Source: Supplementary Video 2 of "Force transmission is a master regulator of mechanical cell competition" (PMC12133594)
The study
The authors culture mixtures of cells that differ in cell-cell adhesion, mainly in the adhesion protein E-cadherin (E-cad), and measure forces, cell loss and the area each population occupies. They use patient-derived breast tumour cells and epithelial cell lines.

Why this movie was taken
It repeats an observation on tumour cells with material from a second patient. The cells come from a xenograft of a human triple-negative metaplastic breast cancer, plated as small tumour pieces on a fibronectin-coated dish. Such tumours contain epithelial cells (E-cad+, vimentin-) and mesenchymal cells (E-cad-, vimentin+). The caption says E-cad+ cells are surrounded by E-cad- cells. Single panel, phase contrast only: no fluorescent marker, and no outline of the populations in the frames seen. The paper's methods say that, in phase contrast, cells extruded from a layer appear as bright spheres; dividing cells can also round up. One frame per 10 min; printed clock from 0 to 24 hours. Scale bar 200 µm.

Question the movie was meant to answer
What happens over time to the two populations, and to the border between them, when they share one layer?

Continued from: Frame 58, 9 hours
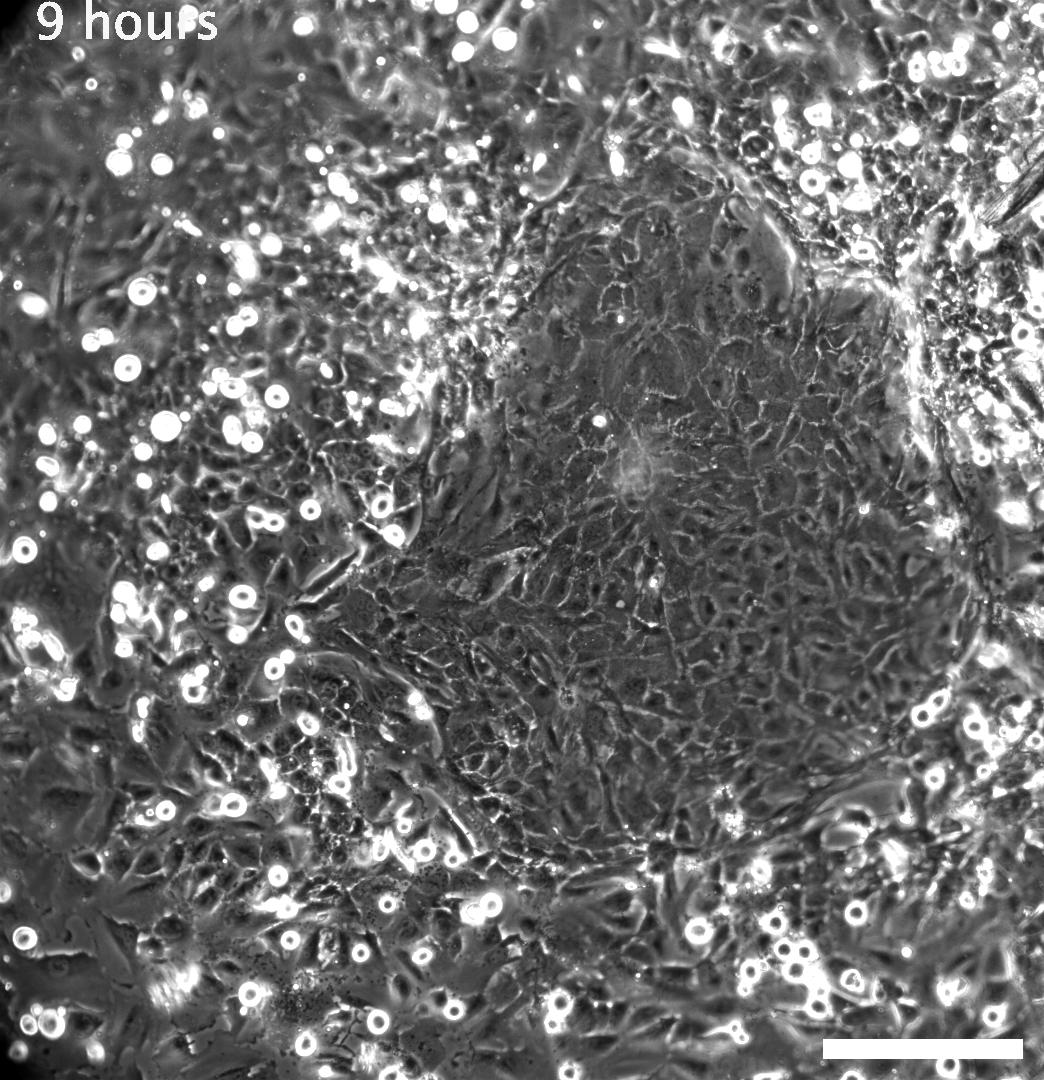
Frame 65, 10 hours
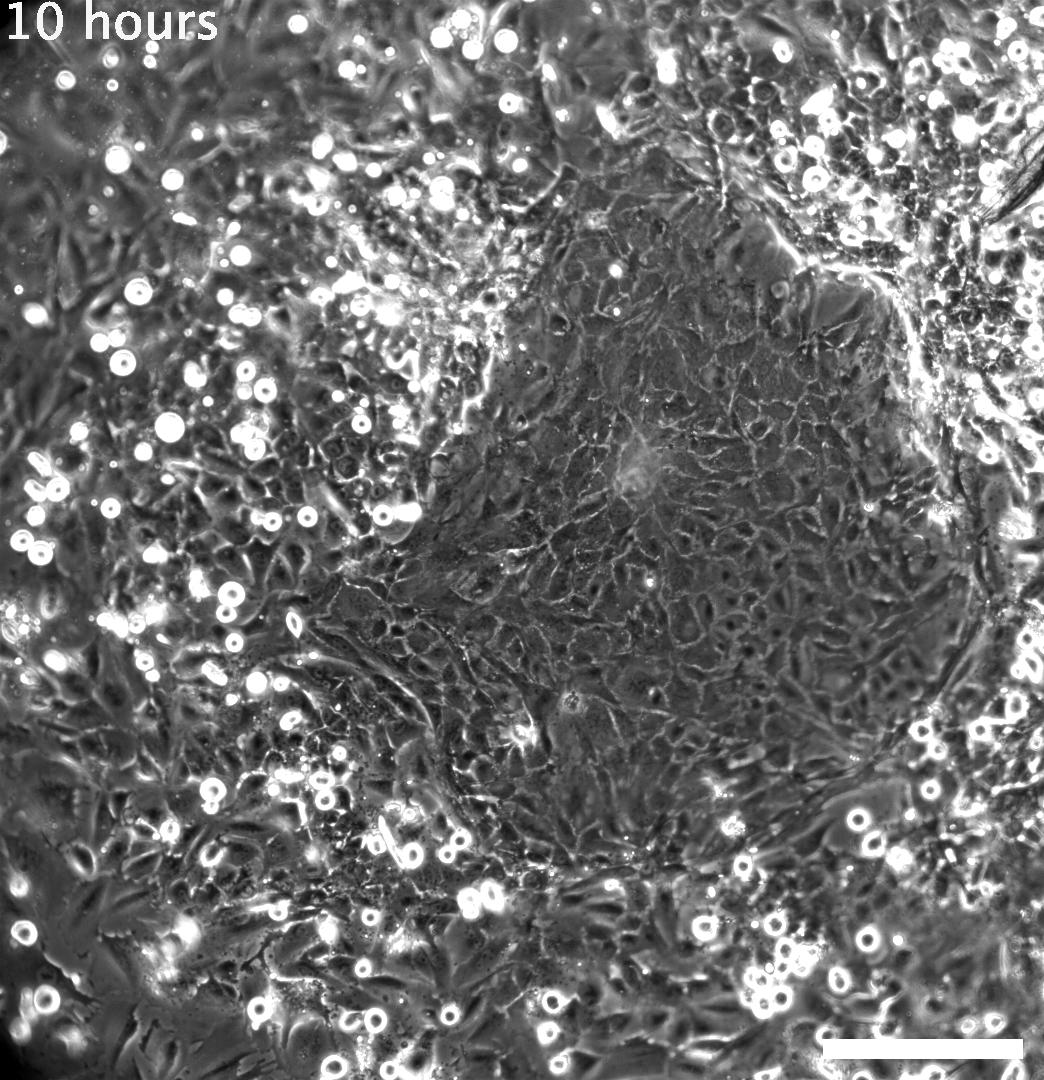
The island gains about 2–3% in area this hour, its lower edge moving roughly 9 µm and its left tip about 5 µm, while both populations show turnover. At the left tip, the slender, bright-edged cell outside flattens and loses its distinct outline within about half an hour, and no new sphere appears in its place. That favours respreading over the lifting-off I suggested. The lower-left arc of elongated cells moves out with the sheet, whereas the upper-right ridge persists without net advance.

In the lower-left island, a bright, irregular body appears among the polygonal cells partway through the hour and remains, probably a cell dying or being extruded. The earlier granular body nearby stays compact, so it has not been cleared.

Outside, the two probable daughters remain round and adjoining, not yet clearly respread. Farther left, one sphere becomes two of similar size, either by division or because a neighbour rounds up. The large sphere is still undivided.

The small body above the island travels steadily for about 150 µm, supporting a loose body or a cell crawling over the sheet.

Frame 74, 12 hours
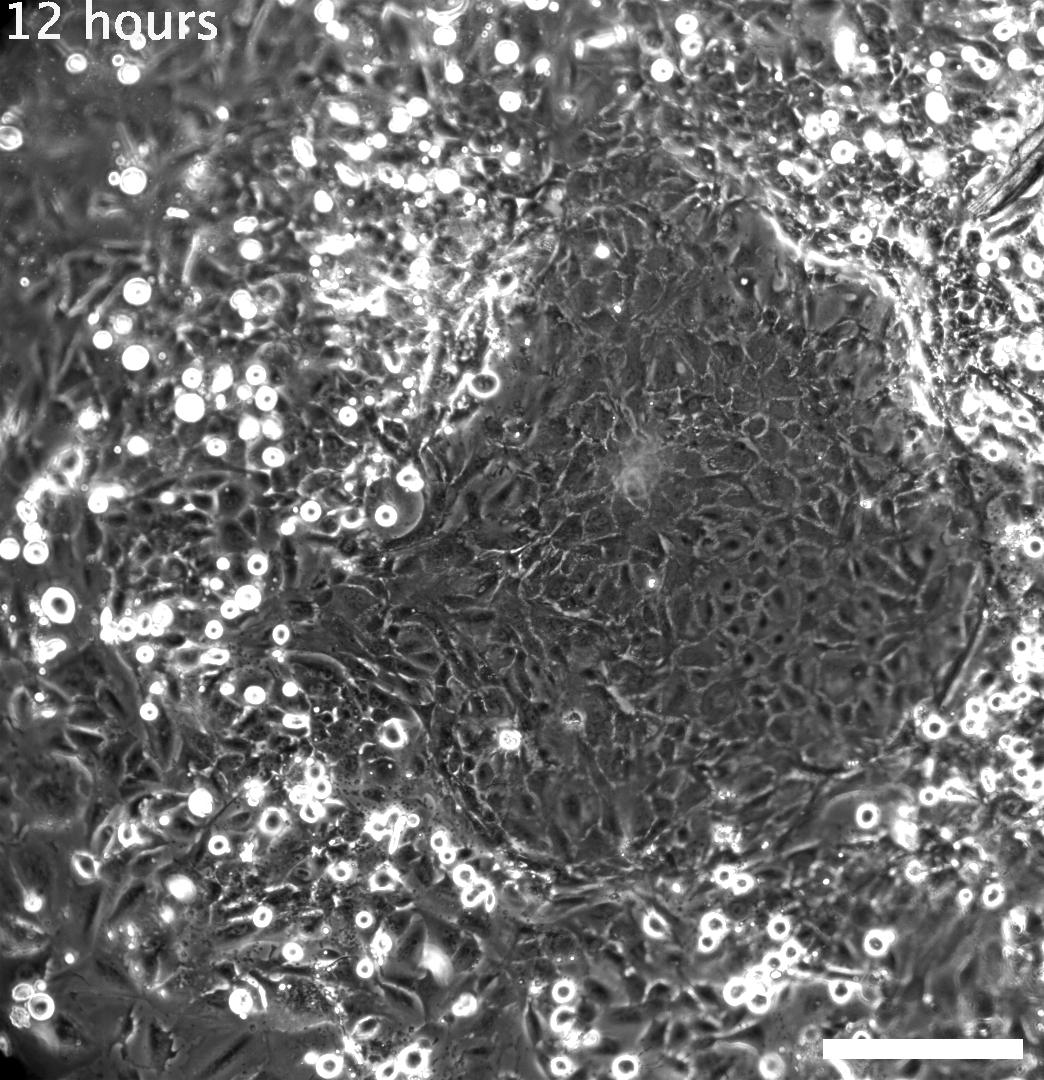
The island advances by another 2–3% in area, its lower edge by about 7 µm, while cells round up in contact with its border. On the upper-left flank, a rounded cell appears at the island's edge early in the interval and persists for over an hour. That is long for ordinary mitosis and leans toward extrusion or death. Near the left tip, a smooth, translucent dome beside two rounded cells swells to about 50 µm, probably a ballooning bleb on a dying cell, although a very flat lamella could look similar.

Rounded cells also collect outside the lower-right edge; along the lower left, elongated island-edge cells form a clearer continuous arc as the edge moves out.

Farther left, an elongated cell rounds within about 20 minutes, consistent with mitotic entry or detachment. The long-followed large sphere remains undivided. In the lower island, the bright irregular body becomes more compact, supporting death or extrusion, while the granular one persists; neither leaves a visible gap.

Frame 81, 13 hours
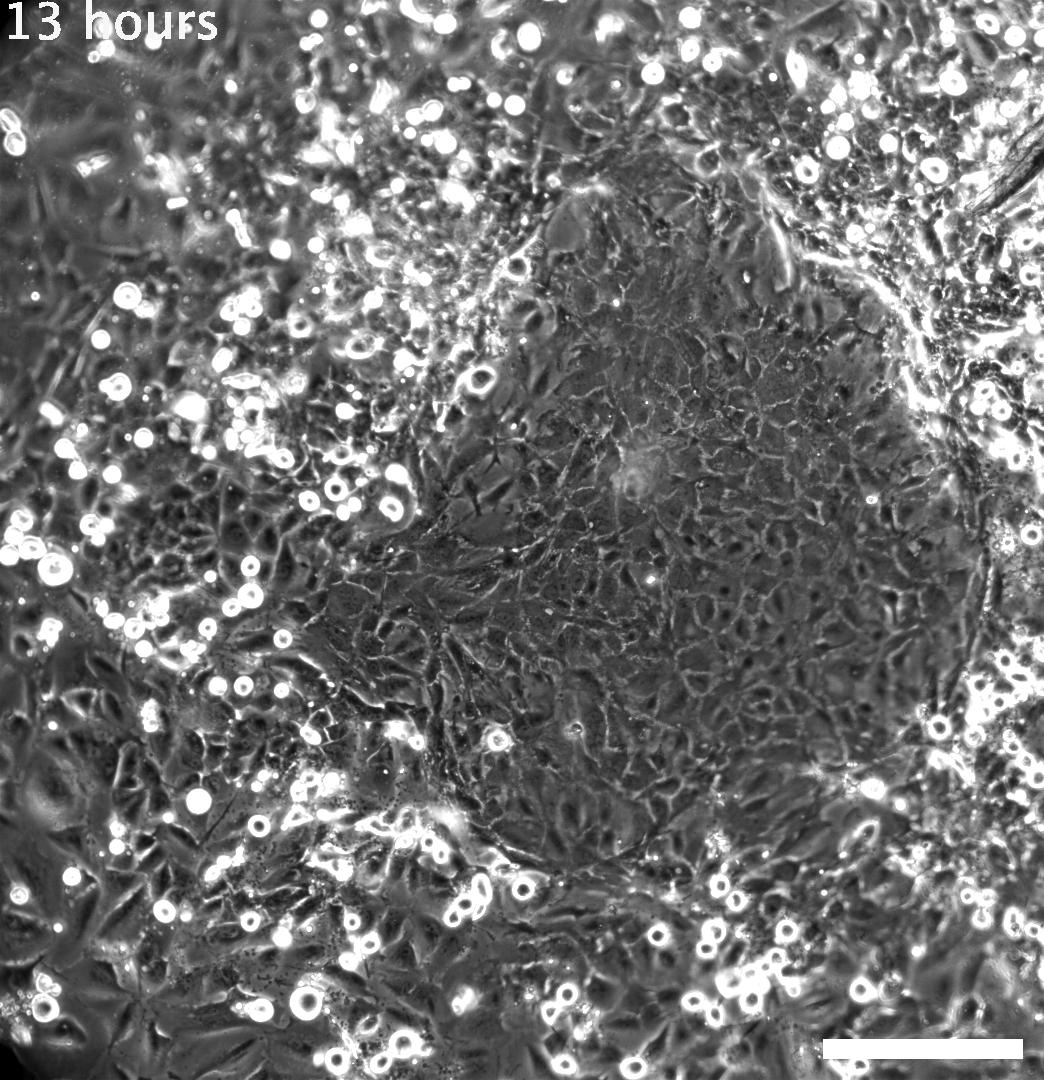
The surrounding layer loses cells this hour while the island keeps gaining, by about 2% in area, chiefly along its lower edge and top. Beyond the left flank, a group of smooth, touching spheres becomes a rough, blebbed mass within about 10–20 minutes, then a scatter of smaller bodies. That speed and fragmentation suggest apoptosis rather than division, though loose cells jostling together could contribute. Nearer the island's left tip, two or three more cells round up and stay round, so the zone beside the interface keeps being replenished with cells dividing or leaving.

Along the upper-left flank, the bright elongated bundle thins again and flat cells reach the edge. Any outward shift there is about one cell width, as in the earlier reversible change, so lasting release is not established. The rounded cell at this border persists, further favouring extrusion or death over ordinary mitosis.

The translucent dome persists beside its two rounded cells with little change in outline, so it is more stable than a rapidly collapsing bleb. In the lower island, the granular body shrinks among intact neighbours, supporting engulfment or death without a lasting gap.

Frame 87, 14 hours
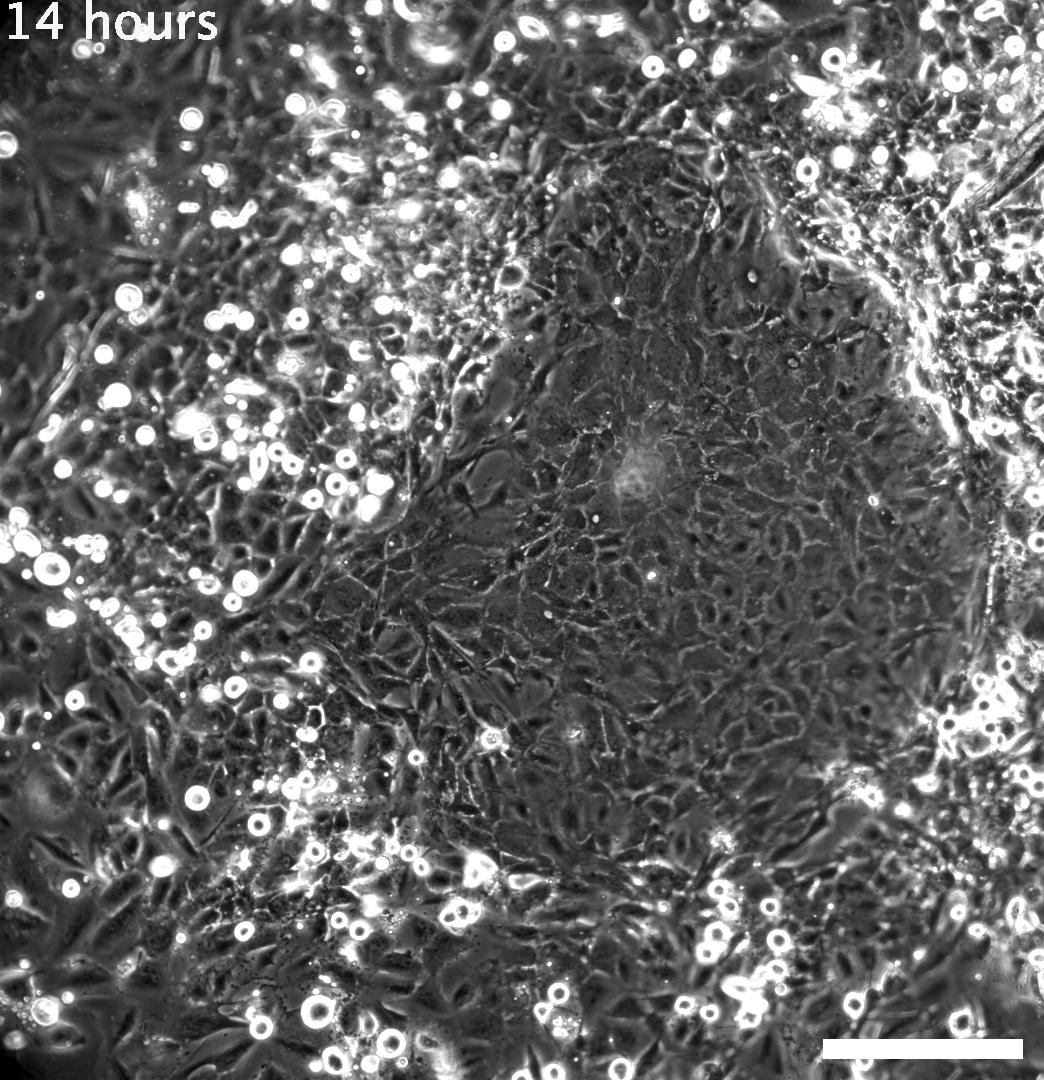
The island spreads on while its upper-left border loosens: its area grows by 2–3% in the hour, its top moves out about 7 µm, and the upper-right front shifts outward by about 10 µm toward the island's top. On the upper-left flank the bundle of elongated cells thins further, and broad, flat cells now meet polygonal neighbours where the bright edge was. The long-lived rounded cell at this edge is gone and leaves no gap, so neighbours probably closed beneath it as it detached, though respreading is possible. Earlier thinning on this flank reversed, so this may too.

Outside, a smooth, bright sphere roughens into a blebbed mass over about 20 minutes, again favouring death. Clearer polygonal outlines beneath the remaining bright bodies suggest that much of the granular zone still has a continuous layer below, although focus may contribute. Near the left tip, the translucent dome is still present at the end of the hour, its outer edge drawn back by perhaps 10 µm, which fits slow retraction of a lamella better than a collapsing bleb.

In the lower island, the compact granular body fades further with the sheet intact.

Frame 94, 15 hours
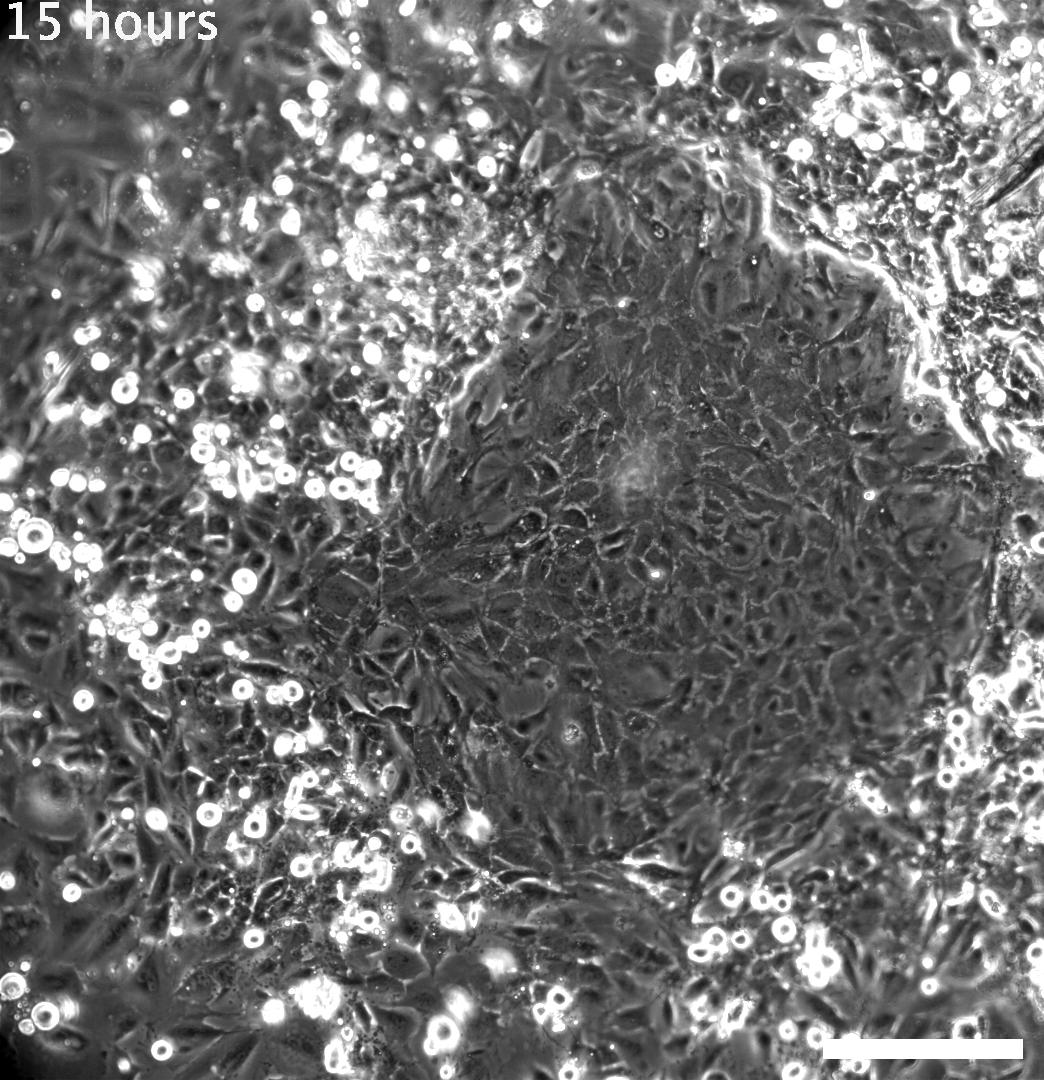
The island redraws a sharp front on both upper flanks as it gains another 2–3% in area, this time mostly at its right edge, which moves about 8 µm. Along the upper right, the patchy ridge becomes a nearly continuous bright line over the hour, and on the upper-left flank a distinct edge returns where the border had looked loosened, so that loosening did not last. Broad, flat cells lie just inside the front, especially near the island's top. Island cells may be spreading against compacting neighbours, but a contractile border would look similar.

Outside, beyond the left flank, a smooth sphere roughens over roughly half an hour into a cluster of small bodies and then a blurred mass, favouring death over division. The translucent dome near the tip shrinks and fades over most of the hour, slow enough for a retracting lamella. The large sphere farther left remains undivided.

In the lower-left island, the bright irregular body loses its brightness within about 10 minutes but leaves a granular patch roughly 40 µm across with small vesicles, still there at the end. A dying cell probably shed or flattened its raised part and left debris within or on the sheet. The granular body nearby is still visible, so it has not yet been cleared.

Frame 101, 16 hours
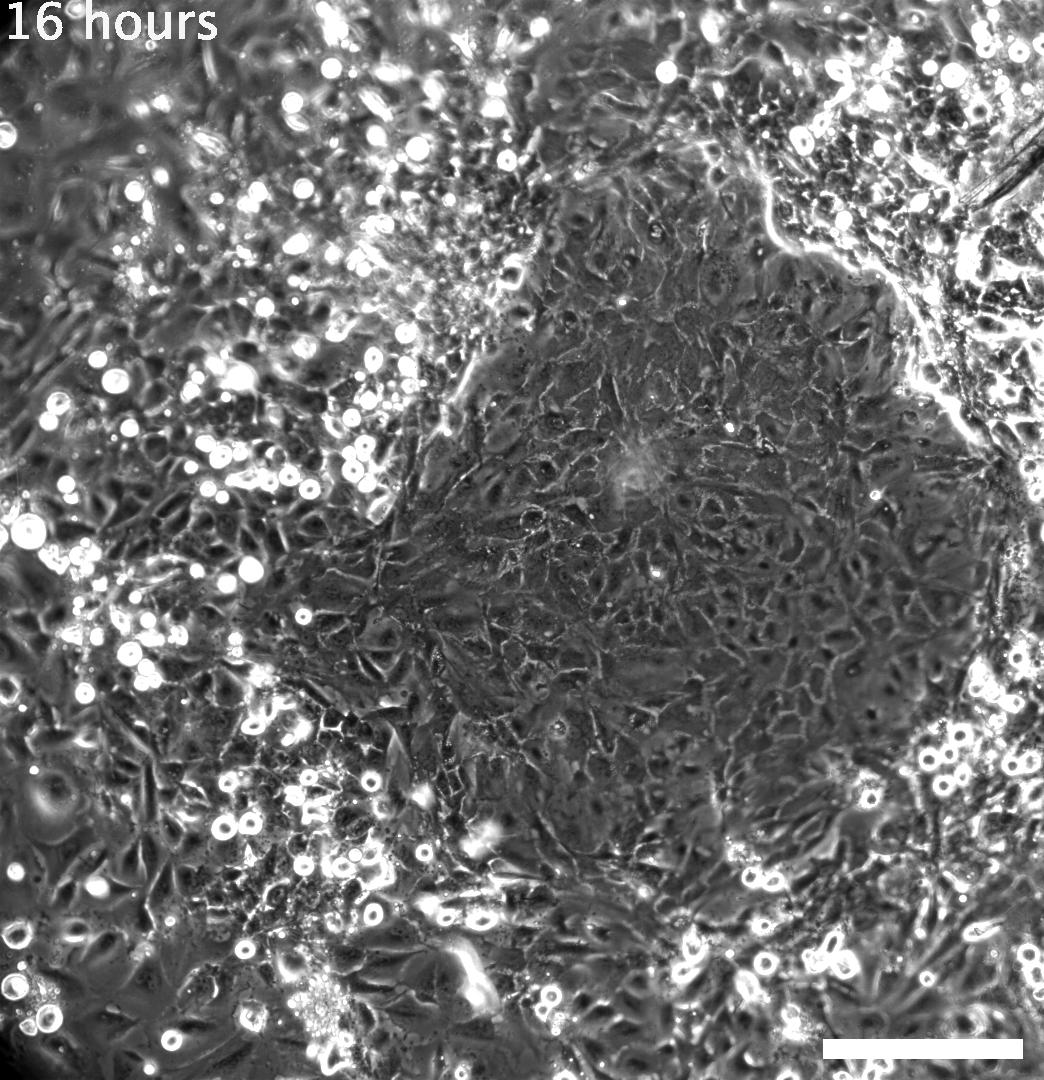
The island remains the gaining side, by about 2% in area, with its right edge and left tip moving roughly 6–9 µm, while turnover reaches the tip. There, a flat cell contracts and becomes a sphere within about 20–30 minutes, then stays round with no sign of splitting. Mitotic entry and early extrusion both fit, and its place at the mixed edge leaves its identity uncertain.

Just below the tip, several smooth spheres give way to rough, blebbed clusters, favouring death, though loose cells drifting together may contribute. Bright, angular spaces then open between the polygonal cells beside them, perhaps because neighbours shrink or lose contact; lifted edges could look similar.

The upper-right front stays fixed and the upper-left edge remains sharp, so that resharpening is lasting at least an hour. Along the bottom, the bright arc weakens and flat, elongated cells blur the boundary, though the cells behind it hardly move. The lower island's granular body persists, and the long-followed large sphere remains undivided.

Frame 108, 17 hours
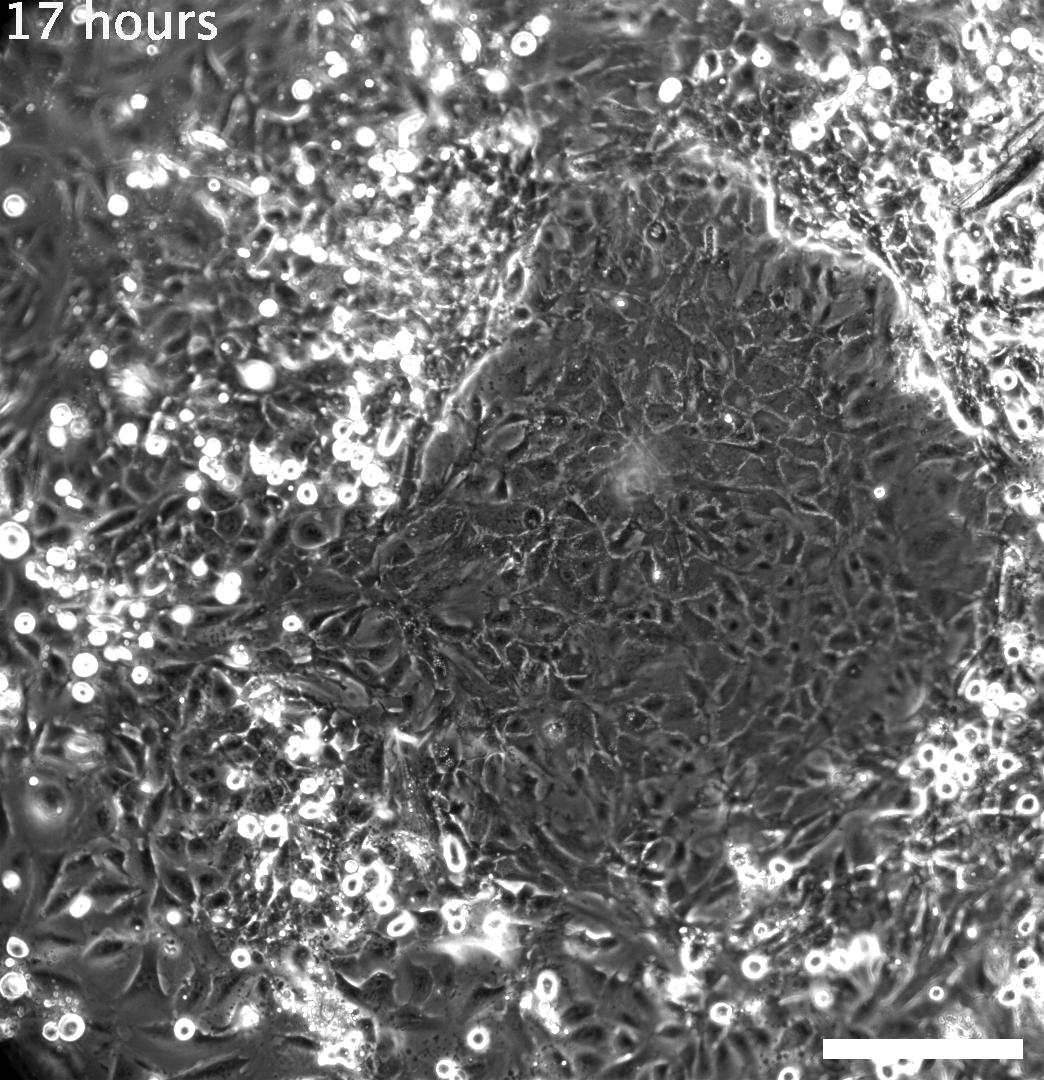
The island firms up its border and gains only about 1% in area this hour, most of it at the left tip. On the upper-left flank, broken bright segments join into a smoother, nearly continuous edge in almost the same place, and a distinct edge also appears along part of the lower right, beside a cluster of rounded cells. Contractile tension would straighten an edge this way, but compression by surrounding cells could too. The upper-right front stays fixed, so sharpening again occurs without measurable advance there.

Outside the left flank, a smooth sphere holds its form for most of the hour, then within 10–20 minutes smears into a rough mass, favouring death over division. Farther out, fewer small bodies remain and polygonal cells show through, suggesting that debris clears over a surviving layer.

Above the left tip, a cell among polygonal neighbours takes on a circular outline, perhaps doming or losing contacts. The sphere at the tip neither splits nor respreads, making ordinary mitosis less likely. The lower island's granular body also persists.

